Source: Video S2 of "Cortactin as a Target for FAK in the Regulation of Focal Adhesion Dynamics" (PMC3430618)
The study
The authors take mouse embryo fibroblasts lacking FAK, stably put back GFP-tagged FAK, either normal or carrying point mutations, and test what FAK's kinase activity and its proline-rich regions do in focal adhesions (sites where the cell attaches to the matrix) and in cell movement.

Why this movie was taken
It shows cells with the mutant GFP-FAK A712/713, in which two prolines of proline-rich region 2, a docking site for SH3-domain proteins, are changed to alanine. Video S1 is the companion with normal GFP-FAK. Green is GFP-FAK, which marks focal adhesions. Cells were plated sparsely on fibronectin-coated glass (2 µg/ml), serum starved, then given growth medium with 50 ng/ml EGF. Single panel, spinning disc confocal, 60X objective, one image every 2 min for 1 h (31 frames in the file). No clock or scale bar is visible in the frames seen.

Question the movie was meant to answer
How does GFP-FAK A712/713 at focal adhesions behave over time, at different edges of the cell, and how does the cell move?

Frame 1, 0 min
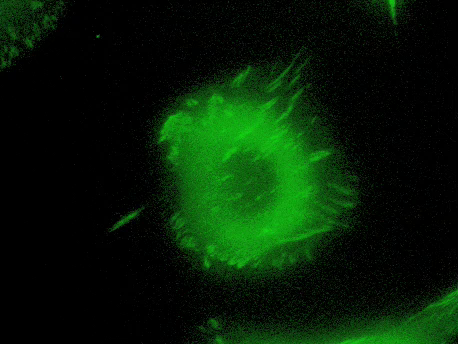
The central fibroblast is gripping fibronectin through focal adhesions, where integrins link the matrix to contractile actin bundles. Talin and paxillin help bring FAK to these sites through its C-terminal targeting domain. There FAK autophosphorylates, recruits Src and promotes the remodelling that lets adhesions assemble, mature and come apart. The A712/713 mutation disables an SH3-docking site in proline-rich region 2. In other work cortactin's SH3 domain helped it bind FAK, and mutating proline-rich regions 2 and 3 reduced the binding (PMC3245448), so the mutation probably weakens FAK's link to actin remodelling; region 3 is still intact. The movie can show whether adhesions still turn over, and whether the cell moves, after EGF.

The mutant still reaches adhesions, since GFP-FAK is concentrated in streaks at several edges, as expected with the targeting domain intact. A large cytosolic pool surrounds the dimmer nucleus, and a few adhesions lie beneath it. Long, slender, aligned streaks at one margin are probably mature adhesions under tension; the opposite side carries short peripheral ones and a broad patch at one corner. With adhesions spread around most of the perimeter, the cell has no obvious single front. An isolated streak beyond the visible cell body could anchor a thin, dim extension or belong to a neighbour. One frame cannot tell which adhesions are growing or dissolving.

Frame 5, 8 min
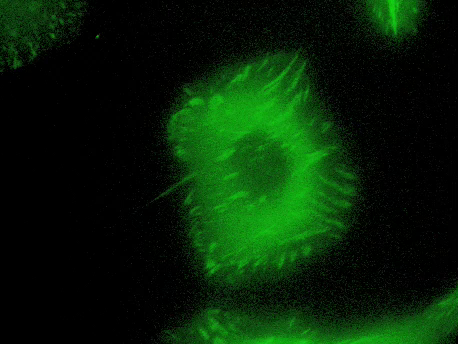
The cell is drawing in one flank while remodelling adhesions elsewhere, so FAK A712/713 permits at least some turnover. The isolated streak now reads as this cell's own tail adhesion: it slid steadily inward, thinned and dimmed, and now continues as a fine strand into the cell body. Sliding of this kind usually means actomyosin pulls while integrin bonds break at the outer end and reform nearer the cell, rather than a sudden rip. The adjacent edge has withdrawn too, and the broad corner patch has largely dispersed.

Beneath the cell, several adhesions stay almost fixed and become more distinct while the nucleus shifts over them, away from the tail, so the cell body is moving across anchored contacts. Adhesions along the opposite margin sharpen, but that edge barely advances; a modest lamella fills in around the long streaks. Neighbouring cells also spread into view, consistent with EGF-stimulated motility, though no unstimulated control is shown.

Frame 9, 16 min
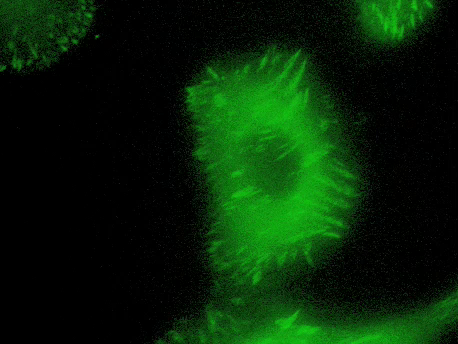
The cell is finishing tail release and tightening its trailing flank, while the opposite margin holds rather than advances. The tail strand shortens and is gone from view by about 12 min, then the flank keeps drawing in. Adhesions reappear along it as short inward-pointing streaks, and its rounded upper lobe becomes a sharp corner held by adhesions, suggesting contraction between retained anchors.

Beneath the cell, turnover is selective: one adhesion beside the nucleus fades between 12 and 16 min, while another grows and drifts slightly inward, so these contacts are less fixed than I said. The fine streaks appearing under the nucleus may be new, or merely uncovered as it shifts over them and displaces bright cytosol. The long opposite adhesions persist, probably under tension, with little protrusion.

The lower margin remodels its adhesions as faint lamella fills the gap to the neighbour; which cell extends it is unclear.

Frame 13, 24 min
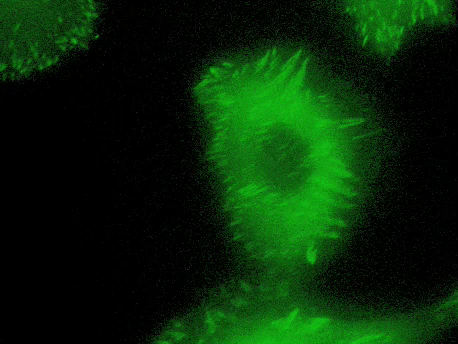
The cell is now polarising: its trailing flank keeps drawing in while a front begins to form on the opposite side. Beyond the older adhesions there, a thin, dim lamella spreads. In its upper part, faint streaks at 18 min lengthen and brighten into two slender adhesions by 24 min, so FAK A712/713 can join new adhesions that grow in place. Rac- and Arp2/3-driven actin assembly probably powers this protrusion. The older streaks keep their outer tips nearly fixed as lamella passes beyond them.

Behind, short adhesions shift inward with the flank and the nucleus advances. One adhesion beside the nucleus fades by about 22 min, and the fine streaks beneath it weaken while still under it, suggesting disassembly; the large neighbouring cluster persists. Along the lower margin most adhesions fade, but one at the corner thickens and brightens, perhaps taking more load. Lamella in the gap remains as this edge withdraws, so it probably belongs to the neighbour.

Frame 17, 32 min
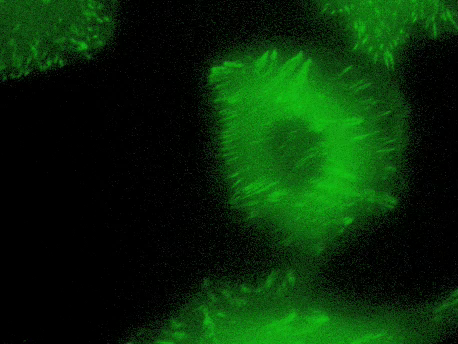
The cell now has a clear front, and its body is following. The lamella opposite the trailing flank fans out quickly until about 26-28 min, then its edge slows. From 28 min, many short FAK A712/713 streaks appear just behind that edge, mostly pointing outward, as expected if new contacts engage actin flow and mature as protrusion slows. A larger adhesion forms at the lamella's lower corner and probably anchors it. The two adhesions that matured earlier stay almost in place, though one loses its outer end, and bright cytosol spreads around them as the nucleus follows.

The rear shortens too: the lower end narrows to a point, and adhesions along it weaken. The thick corner adhesion I thought might be taking load fades by 30 min, so its brightening was only temporary. The upper rear corner slides inward while the long upper streaks keep their outer tips nearly fixed. The mutant is thus present in both assembling and disassembling adhesions; without S1, rates cannot be judged.

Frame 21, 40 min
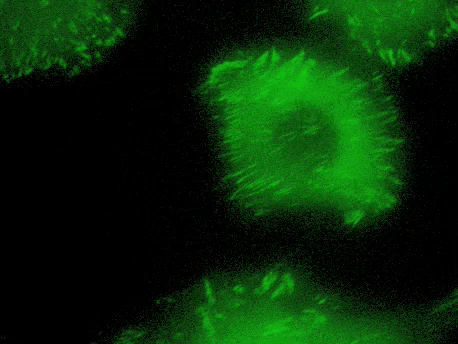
The cell is pausing at its front while its lower end lets go and its body catches up, so the polarity seen at 32 min is weakening. The front edge stops advancing and draws back slightly, mainly at 34-36 min, while the short adhesions behind it lengthen, brighten and now reach the margin. Protrusion has probably fallen behind contraction and retrograde actin flow, whose pull matures these contacts. The front's upper part now lies against the upper neighbour with no dark gap between them, which may also hinder it.

The lower point dims, thins and is withdrawn mostly between 34 and 38 min, and a dark gap reopens toward the lower neighbour. It leaves a smooth, inward-curving edge between the flank adhesions and a corner contact that grows into a cluster of streaks, as expected if contractile actin spans two anchors and loads them.

As the lower end detaches, the nucleus shifts toward the front and upper margin almost twice as far as in the previous 8 min, probably because a restraint at the rear is gone. The broad adhesion beside the lower flank cluster weakens but is still there at 40 min, while streaks beneath the nucleus change within minutes, so FAK A712/713 adhesions still remodel under the cell body.

The trailing flank slows and, near its upper corner, stops; by 40 min that corner pushes out a small, dim extension, perhaps a competing protrusion.

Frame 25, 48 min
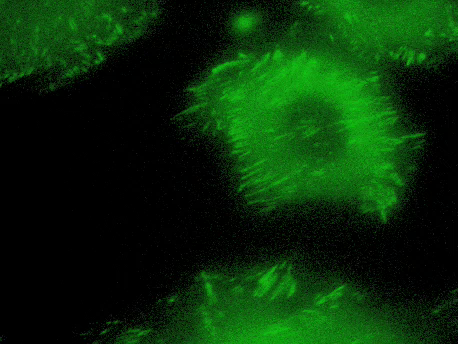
The cell is now protruding from two opposite sides, so its single polarity has broken down. The small extension at the upper rear corner was indeed a competing protrusion: from 42 min it spreads into a dim lamella, and slender FAK A712/713 streaks lengthen within it by 46-48 min. Local Rac and Arp2/3 activity is probably rising there, and its new contacts would resist movement toward the old front.

The old front restarts only locally. Between 42 and 46 min one contact gains a thin outward streak, perhaps a new adhesion along a filopodium-like actin bundle, and faint lamella fills in below it by 48 min. At the lower front corner, the cluster that grew earlier disperses by 44-46 min while a narrow spike forms nearby, so anchorage shifts within minutes.

The rear flank has not stopped: below the new lamella its adhesions keep sliding inward. The central adhesion beneath the nucleus broadens and brightens until about 46 min, so mutant-containing adhesions vary widely in fate within one cell.

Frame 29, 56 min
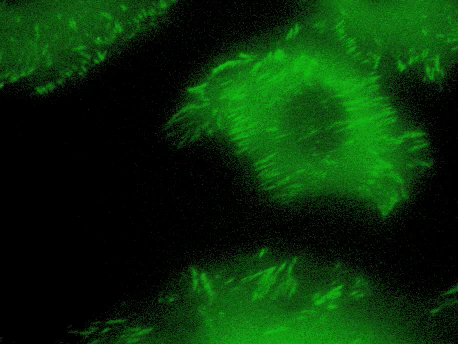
The cell is still stretched between two opposing protrusions, both consolidating while the flank between them contracts. At the upper rear corner the lamella fans outward, mainly between 52 and 54 min, and FAK A712/713 streaks lengthen and multiply inside it. The flank below slides inward with its adhesions, faster than in the previous 8 min, leaving a deepening concave edge, probably where actomyosin spans the retained anchors.

At the old front, the single outward contact of 46 min is now one of several short streaks in a modestly advancing lamella, so the local restart has gained new anchorage. The narrow spike at the lower front corner shortens and blunts. The nucleus no longer advances toward the old front but drifts toward the upper margin, by roughly a sixth of its width, as might happen if forces along the front-rear line nearly balance.

The central adhesion under the nucleus loses about half its signal and narrows to a thin streak, suggesting slow disassembly, while streaks near the nucleus's front edge lengthen. From about 50 min contacts are also clear beyond the upper margin, but they could belong to this cell or the encroaching neighbour.

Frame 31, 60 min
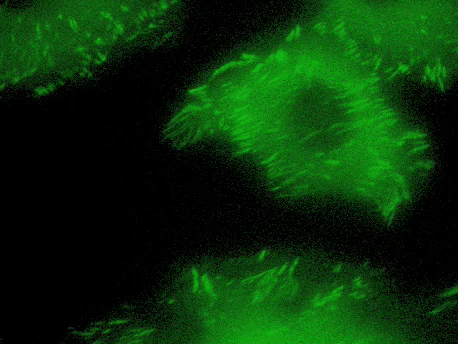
The cell ends the hour still anchored on opposing sides, with its rear flank contracting between them. Adhesions along the lower flank keep sliding inward, and the concave edge above them deepens, as expected if actomyosin pulls on contacts that slip or re-form nearer the cell. The upper rear lamella barely advances, yet its FAK A712/713 streaks become longer and better defined, reaching its margin; tension is probably maturing them as protrusion slows, although slightly sharper focus at 60 min may exaggerate this.

The lower front corner pushes its tip out again, so its shortening at 56 min was only temporary. Other front contacts hold nearly still, and the nucleus shifts only slightly toward them.

Over the hour, the mutant has joined growing, sliding and disappearing adhesions while the cell released its tail and moved modestly before losing its single front. The intact docking site is therefore not absolutely required for remodelling or movement, but efficiency and persistence need comparison with S1.

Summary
Fibroblasts move by coupling actin protrusion to new integrin adhesions while contraction loads older ones and detaches the rear. FAK normally helps regulate this turnover; here GFP-FAK A712/713 marks the adhesions.

At 0 min the cell was anchored around most of its perimeter, with a tail adhesion beyond its body. That contact slid inward, thinned and was gone by about 12 min, while the trailing flank contracted. From 18 to 32 min a lamella spread on the opposite side and filled with short adhesions, giving the cell a single front. By 40 min the front had paused as its adhesions lengthened, and the lower end had withdrawn, mostly at 34-38 min, as the nucleus moved forward almost twice as fast as before. From 42 min a second lamella grew from the upper rear corner, so by 48-60 min two protrusions opposed each other across a contracting, concave flank. The nucleus travelled about one and a half of its own widths in the hour; after 48 min it drifted toward the upper margin rather than the old front. Rac-driven protrusion and actomyosin tension are likely drivers, neither imaged here.

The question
The movie answers this partly. FAK A712/713 adhesions behave differently by region: at the tail the contact slides inward and disappears (0-12 min), and rear-flank contacts keep sliding inward for most of the hour; at the old front they appear behind the advancing lamella (24-32 min), then lengthen as it pauses (40 min); at the upper rear corner they lengthen within a new protrusion (44-60 min). The long upper streaks kept their outer tips nearly fixed from about 10 to 40 min, while contacts under the nucleus varied in lifetime. The cell moved, then lost its single front. The mutant therefore permits adhesion remodelling and movement. The normal-FAK cell of S1 also made and lost lamellae at different edges, and its nucleus travelled only about one width, so neither the lost front nor the distance moved marks a defect here. Whether single adhesions turn over more slowly needs measured rates in many cells. Proline-rich region 3, which also contributes to cortactin binding (PMC3245448), is intact, so this is not a test of losing that link completely.

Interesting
1. The front and lower end gave way where neighbours lay close, and the new lamella grew on a free side. The dark gap to the upper neighbour closed by about 30 min and the front drew back at 34-36 min; the lower end, bridged by dim signal to another neighbour from about 14 min, withdrew at 34-38 min. This fits contact inhibition of locomotion, in which fibroblast protrusions stop or contract at a contact and new ones form at a free edge (PMC4761371). Low confidence: membrane contact is not visible, out-of-focus light could fill the gaps, and spontaneous repolarisation is possible. Test with a membrane marker and a Rac sensor, comparing isolated with colliding cells.

2. The new protrusion arose from a retained rear corner, so existing adhesions may provide a platform for repolarisation. The location is clear, the cause is a guess. Test by locally severing or relaxing that corner, in mutant and normal-FAK cells, and recording where the next lamella forms.

3. Neighbouring adhesions under the cell body had different fates: some faded within minutes, while one central contact broadened until about 46 min, then narrowed to a thin streak that was still present at 60 min. Local tension or microtubule targeting might set lifetime. The variation is fairly certain, although focus and cytosolic signal affect visibility; the cause is unknown. Test with TIRF imaging of paxillin, microtubules and a talin tension sensor.

